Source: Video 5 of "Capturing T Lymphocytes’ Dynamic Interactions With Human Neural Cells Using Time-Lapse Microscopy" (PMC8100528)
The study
The authors co-culture activated human CD8+ T cells with primary human fetal astrocytes or neurons, film them, and track T cell movement with or without prior IL-1β treatment of the neural cells, used to mimic inflammation.

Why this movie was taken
It is the untreated neuron co-culture. Neurons (magenta) are labelled with Taxol Janelia Fluor 646, which fluoresces only when bound to microtubules. T cells, activated for 5 days with anti-CD3/anti-CD28, are labelled with CFSE (green). The Taxol dye was not washed out and also enters T cells; white is a channel added afterwards where CFSE and Taxol dye overlap (T cell polymerized microtubules). Single panel: 3D view of deconvolved spinning-disk confocal stacks (21 slices), one per minute for 2 h, clock in minutes at lower right. Gridlines 20 µm.

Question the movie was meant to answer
How do activated CD8+ T cells move and contact untreated human neurons over 2 h, and can both cell types be followed?

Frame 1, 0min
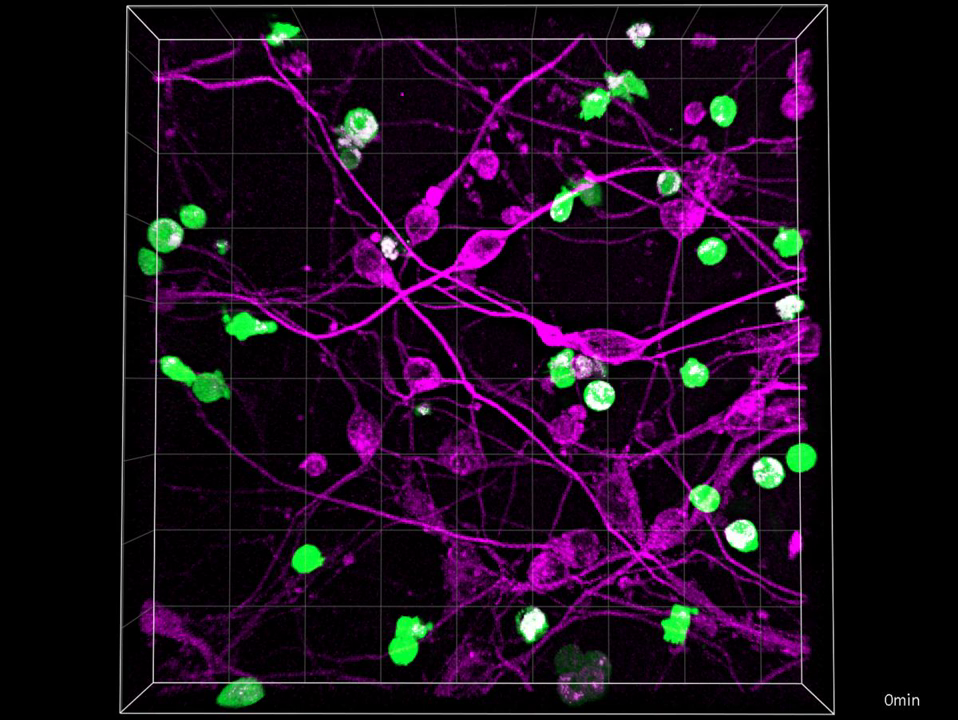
This culture pairs human neurons with activated CD8+ T cells. The neurons extend long axons and dendrites built around microtubule bundles, so the Taxol dye traces continuous neurites between cell bodies, where microtubules curve around an unlabelled nucleus. From other work, T cells crawl in an amoeboid way: actin pushes out the front, myosin contracts the rear, and the microtubule-organizing centre usually trails behind the nucleus, swinging toward a target if a firm synapse forms. Without IL-1β, the experiment asks how much these cells roam, touch and linger on uninflamed neurons.

At the start, the neuronal network looks largely intact, with smooth, crossing neurites, although some small round bodies may be debris or unhealthy cells. About thirty T cells, most roughly 8 µm across, are scattered singly or in small groups. Many are round, suggesting they are resting or weakly attached, while others are lobed or elongated, a shape consistent with crawling. Several lie beside neurites, and a small group sits under one neuron's cell body, but a single projected view cannot prove contact. CFSE/Taxol overlap ranges from absent to nearly filling the cell, probably reflecting uneven dye uptake as well as microtubule content; a few small, fragmented overlap-positive bodies may be dying T cells.

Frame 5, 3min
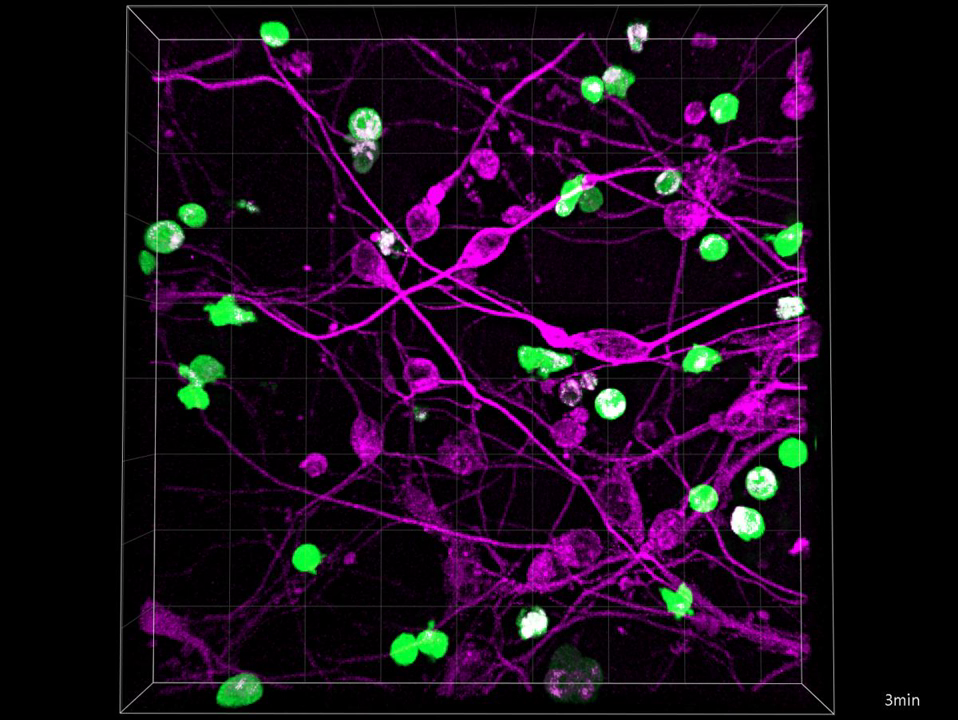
The activated T cells are crawling and probing, while the neurites hold still. Over three minutes the neurites keep their paths, so stable microtubule bundles give a fixed reference for T cell movement; only the two spindle-shaped neuronal cell bodies creep, by about 1–1.5 µm. The lobed T cell below the neuronal crossing extends, contracts into a spiky form and advances about 6 µm toward a neurite bundle. One member of the pair at the left edge of the network slides past its dimmer partner. Such quick reshaping fits actin-driven protrusion alternating with myosin contraction.

The group beneath the neuron's cell body loosens: one T cell elongates and shifts along its underside, its overlap signal mostly on the trailing side, as expected if microtubules sit rearward. The faint, overlap-positive bodies separate from it, arguing against a stable cluster.

Other round T cells barely move. However, a lobed cell at the upper edge has rounded up, so roundness can be a brief pause rather than the lasting rest my first note implied.

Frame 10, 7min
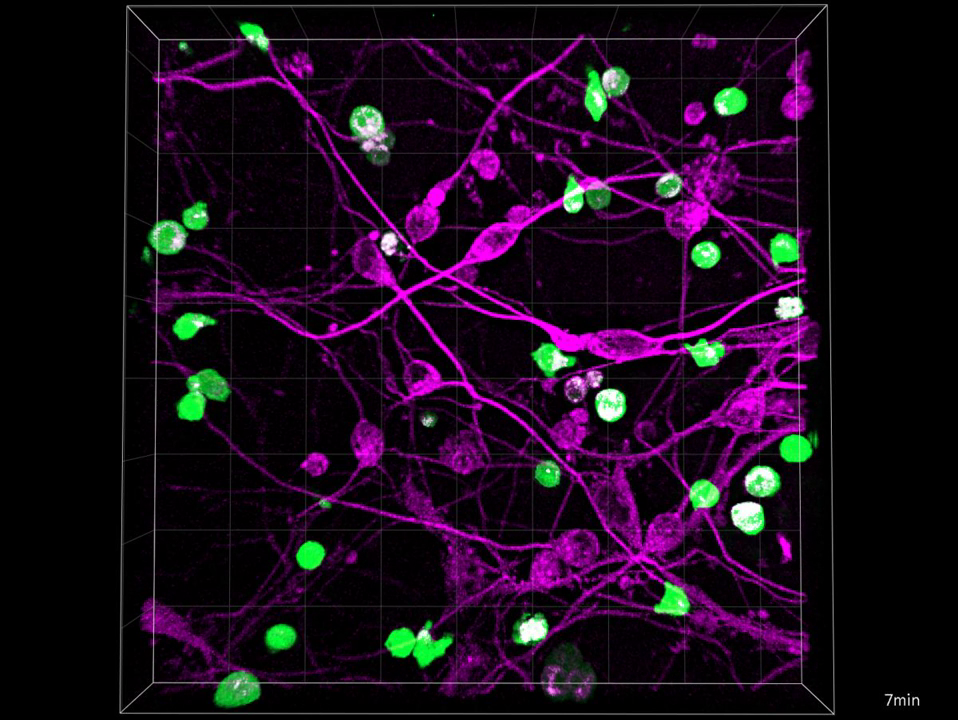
Some activated T cells now polarize and crawl, while others probe without leaving their place. The lobed T cell near the left neurite bundle travels about 10 µm away from the network's centre in four minutes, drawing out a narrow tail that holds much of its overlap signal. The T cell at the upper left also moves with overlap at its rear, supporting a trailing microtubule organizer. Below, one paired T cell pushes out a broad protrusion, then retracts it, still beside its dimmer partner.

The T cell under the neuron's cell body compacts but stays there, so my earlier "trailing side" label was premature; it may be lingering, though a synapse is unproven.

Two round T cells appear abruptly among the neurites, probably settling from the medium.

The neurites keep their layout, but the two spindle-shaped neuronal cell bodies slide a further 1.5–3 µm along their processes. This may be slow somal translocation, as in young migrating neurons, or mechanical tension.

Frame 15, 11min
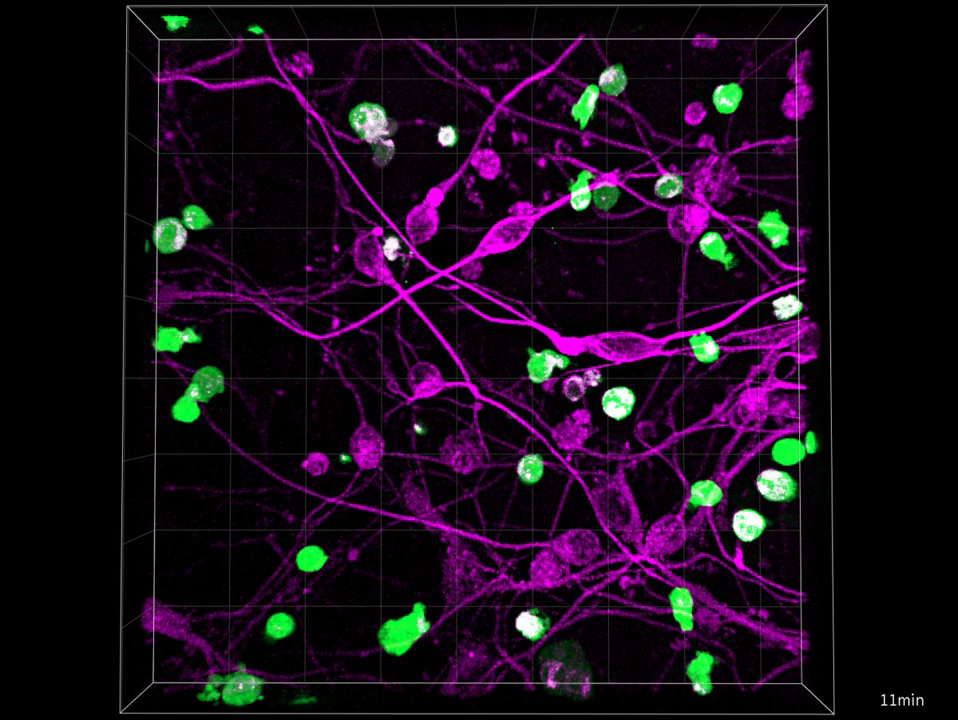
The activated T cells mix probing in place with brief crawling, and contact with a neurite does not by itself stop them reshaping. The T cell under the spindle-shaped neuron repeatedly extends away and retracts, while an overlap-rich tail stays next to the neuron. This revives my withdrawn "trailing" reading: probably a uropod tethered as the front searches, although a microtubule organizer turned toward the neuron would look similar. Farther along the same neurites, another T cell alternates between spiky and compact with little net travel.

A round T cell in the open gap stays smooth until about 9 minutes, then extends an overlap-poor process, suggesting a new front opposite its microtubules. The leftmost crawler advances another 5–6 µm, overlap still rearward, and two T cells along the lower edge press together until their outlines merge. At the lower left edge, a large, smooth T cell begins to throw out ragged lobes at about 10 minutes.

The upper spindle-shaped soma slides another 3–4 µm while the lower one pauses and neurite crossings stay fixed. Movement of one soma without the other favours somal translocation over culture drift, though tension remains possible.

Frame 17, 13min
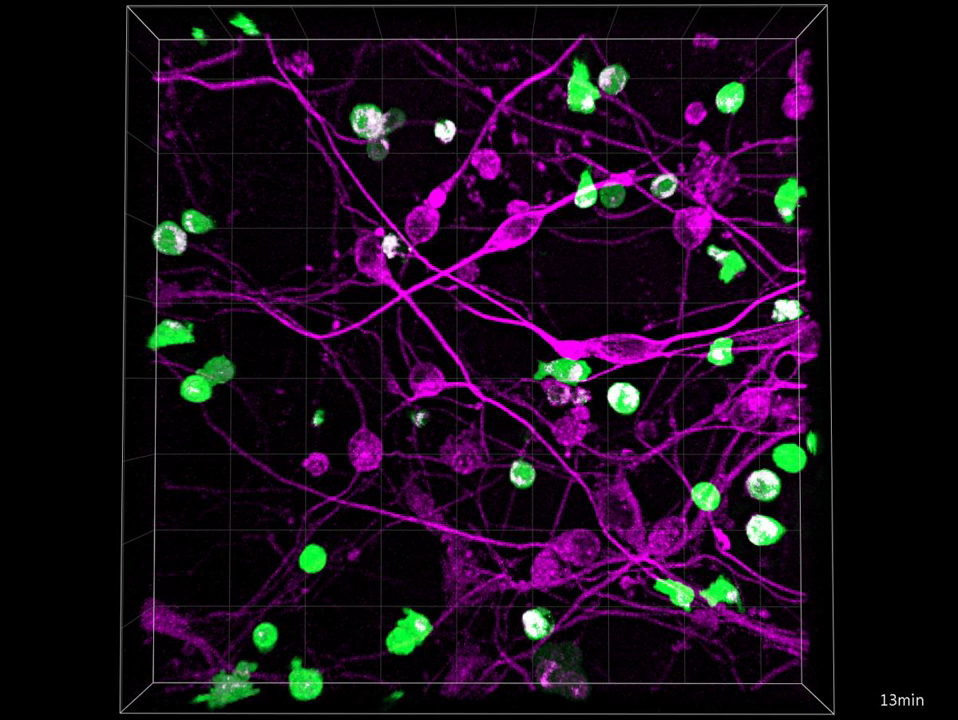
The activated T cells move into a faster crawling phase, and one covers ground at a pace typical of amoeboid T cells. This cell, near the lower edge, stretches with a tail behind it and travels about 20 µm in two minutes, stopping near another T cell over the neurite bundle. The T cell in the open gap moves into the overlap-poor process it had extended, leaving a narrow overlap-rich projection behind. That supports my guess of a new front opposite the microtubules.

The T cell under the spindle-shaped neuron behaves differently: its body pulls in along the neuron's underside, overlap-rich end foremost. This weakens the tethered-uropod reading; a reversal or microtubules turned toward the neuron also fit, and a synapse remains unproven. Another T cell slips about 4 µm along a neurite after a brief protrusion.

The upper spindle-shaped soma advances another 2–3 µm while the lower moves by 1 µm or less, so their translocation is not in step. A small, elongated body with Taxol signal but no CFSE travels about 8 µm among the neurites, turning as it goes and joined to no process. It is probably a loose neuronal fragment or an unlabelled cell rather than a moving neurite.

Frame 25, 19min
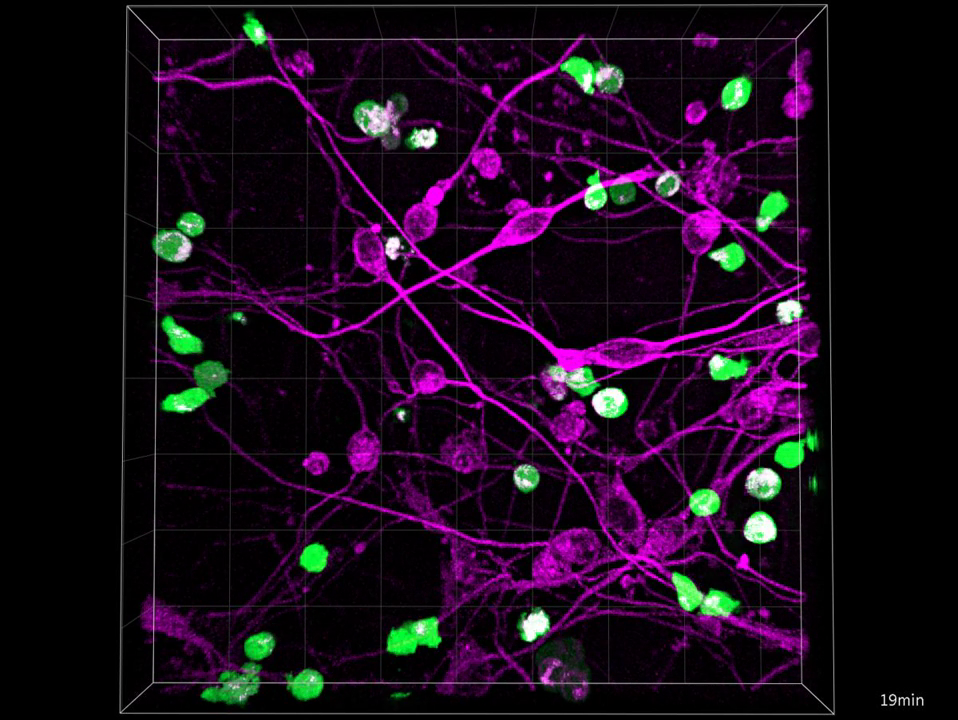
The activated T cells return to local probing: they reshape every minute but mostly stay within about 5 µm of where they began. The fast crawler halts at the neighbour it reached, and both elongate and press together, so at least here the stop may owe as much to another T cell as to the neurites. The T cell in the open gap rounds back toward its overlap-rich projection, which never left its place; my earlier note read this as forward movement, but a tethered rear or search-and-retract cycle fits better. The T cell under the spindle-shaped neuron slips slightly downward yet lingers.

The upper spindle-shaped soma slides another 3 µm, and two T cells beside its process shift about as far the same way. They are probably adhered and carried along, though independent crawling is possible.

A small CFSE-positive body travels roughly 30 µm on a steady course while nearby round T cells stay put. This could be a motile T cell fragment rather than a dying cell, or drifting debris.

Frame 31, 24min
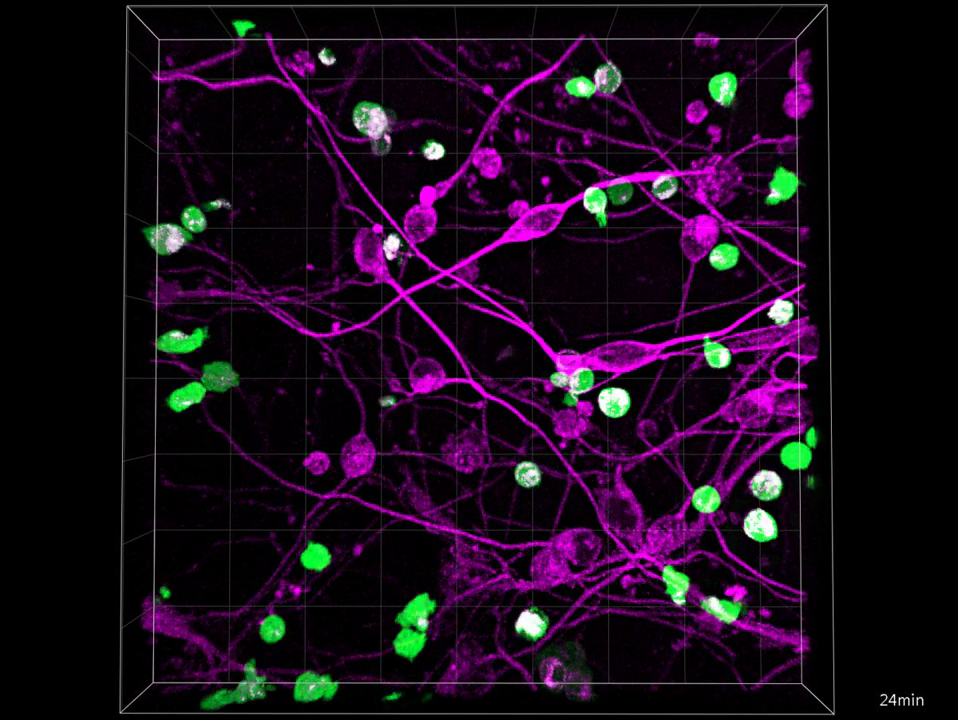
The activated T cells keep searching over short range, and their contacts with one another can break. The fast crawler and the neighbour it had pressed against separate along the neurite bundle by 24 minutes. At the upper edge, a T cell elongates and crawls partway around its rounder partner, still beside it.

One T cell on the upper neuron's process retracts an extension on one side, stays round for several minutes, then protrudes from the opposite side without moving its body. That fits an anchored cell restarting its actin front in a new direction, not committed crawling.

The upper spindle-shaped soma slides about 3 µm farther, but the T cells along its process stay put, so my idea that they were carried along now looks doubtful.

A small CFSE-positive body, probably the one seen earlier, covers another 30 µm or so at a steady pace, while a second small body shifts only about 5 µm. This argues against general flow, though local drift remains possible.

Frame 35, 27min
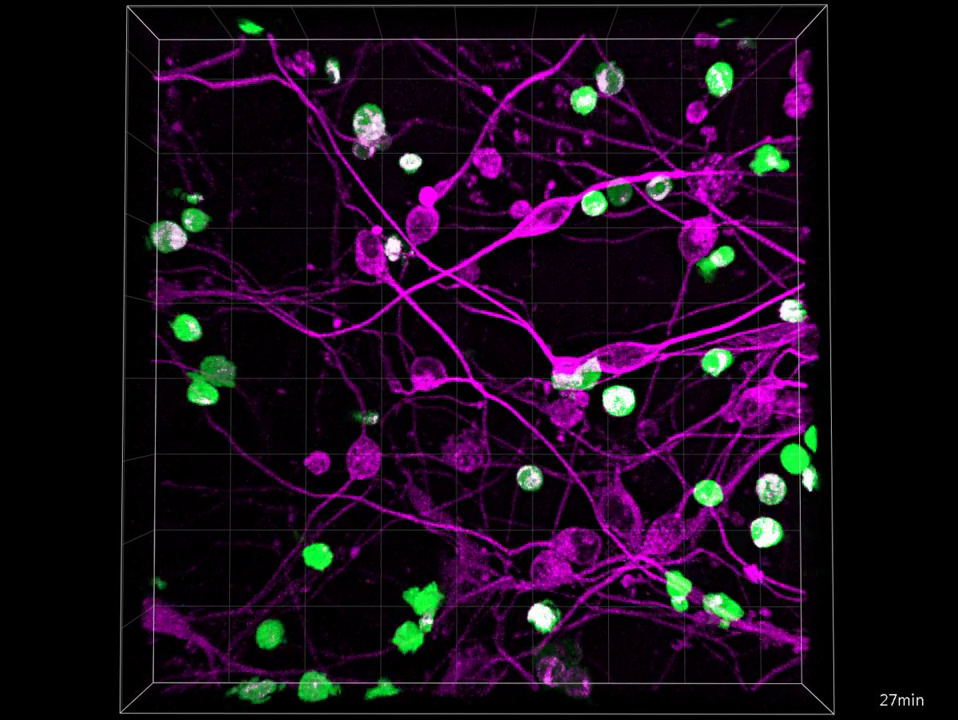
The activated T cells keep switching between protrusion and rounding, and the one under the lower spindle-shaped neuron tightens its apposition. It withdraws the process that pointed away and by 27 minutes lies flattened along the neuron's underside. The overlap spreads along that side, which could mean microtubules facing the neuron, but neuronal Taxol signal so close by could also contribute. Prolonged lingering is clear; a synapse is not.

Nearby, a T cell by another soma stays round, then extends an overlap-poor process at 27 minutes, again fitting a new front opposite its microtubules. The anchored T cell on the upper process retracts its extension, while one near the right edge crawls about 7 µm.

The upper spindle-shaped soma slides another 2–3 µm without shifting those T cells, further weakening the carried-along idea. The slower of the small CFSE-positive bodies now moves several micrometres and changes direction, which argues against a simple steady current, though motile fragment or loose debris remains undecided.

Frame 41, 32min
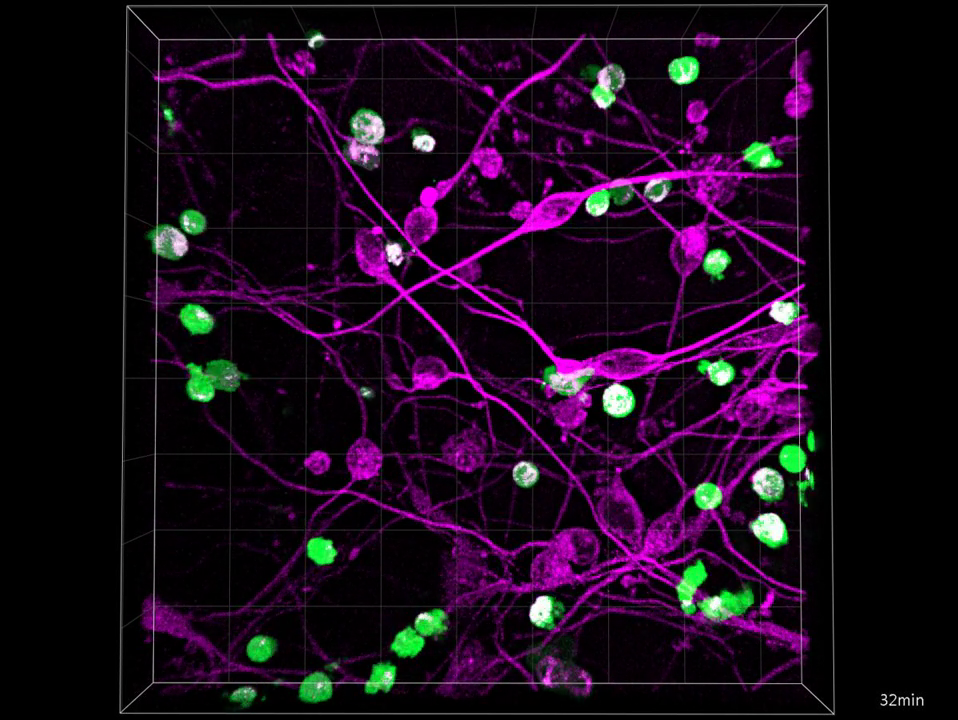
The activated T cells keep producing protrusions without committing to them. The T cell beside the right-hand neuronal soma withdraws its overlap-poor process by 29 minutes, rounds up, then extends a smaller one at 31 minutes. The "new front" I described was therefore a transient probe. Another T cell beneath it keeps a process out from 28 minutes, yet its body edges the opposite way, so that process could be a tethered rear.

Under the lower spindle-shaped neuron, the lingering T cell stays flattened until 31 minutes, then turns spiky and pushes its overlap-poor end out on the other side. It is still apposed but repolarizing, which argues against a fixed, mature synapse.

Near the lower edge, three T cells briefly line up in a chain, then round into separable bodies. A T cell at the upper right glides about 10 µm with little elongation.

The right-hand soma slides about 4 µm down its process while the upper spindle-shaped soma advances 2–3 µm in a different direction, again favouring somal movement over drift.

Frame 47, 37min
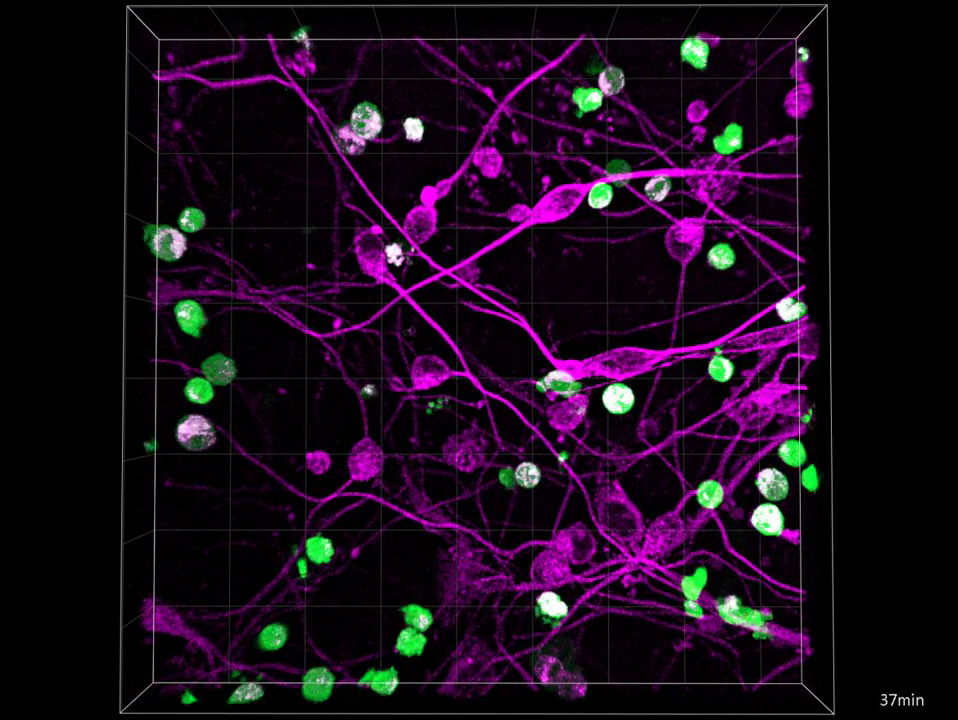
The activated T cells keep reshaping within small territories, and contact with neurons still neither stops nor commits them. The one under the lower spindle-shaped neuron withdraws its side process by 35 minutes and flattens against the neuron again, so its earlier repolarization was temporary; repeated probing fits better than steady arrest. Nearby, a T cell swings its process around its body before shrinking it, which makes my "tethered rear" idea unlikely. Over the lower neurite bundle, two T cells alternate each minute between elongated and compact, while the upper-right T cell crawls about 10 µm.

The upper spindle-shaped soma advances about 2 µm, closing on a T cell ahead, while a dimmer T cell shifts about 5 µm to the other side of the process. The right-hand soma slips back about 3 µm along its process, undoing most of its earlier slide, so elastic tension there looks likelier than directed movement.

A large, overlap-rich T cell appears by the left pair at 35 minutes, probably settling from the medium. Small CFSE-positive bodies appear near the network's centre and, if tracked correctly, move 15–20 µm in a minute in similar directions beside a stationary T cell, favouring drifting fragments over crawling ones.

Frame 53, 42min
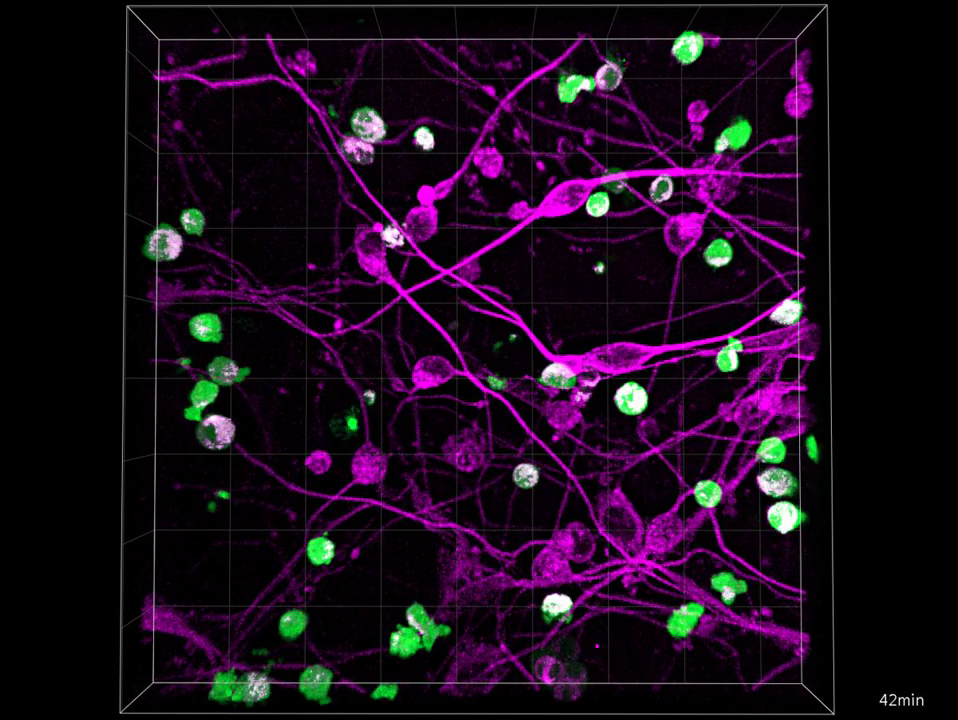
The activated T cells pass and part from one another while still searching locally. Over the lower neurite bundle, two T cells stretch out near each other by 40 minutes, then end on opposite sides of the bundle, each about 7 µm from where it began, so crossing neurites does not trap them. At the upper right, a T cell elongates and edges forward with its overlap signal at the narrow rear, again fitting trailing microtubules. At the upper edge, another draws about 5 µm away while an overlap-rich part still points toward its round partner.

Under the lower spindle-shaped neuron, the lingering T cell rounds up without leaving, overlap still strongest facing the neuron; a synapse remains unproven.

The upper spindle-shaped soma advances about 2 µm and the T cell ahead shifts aside, perhaps nudged. The right-hand soma slips back a further 1 µm or so toward its starting place, again as elastic tension in its process would predict.

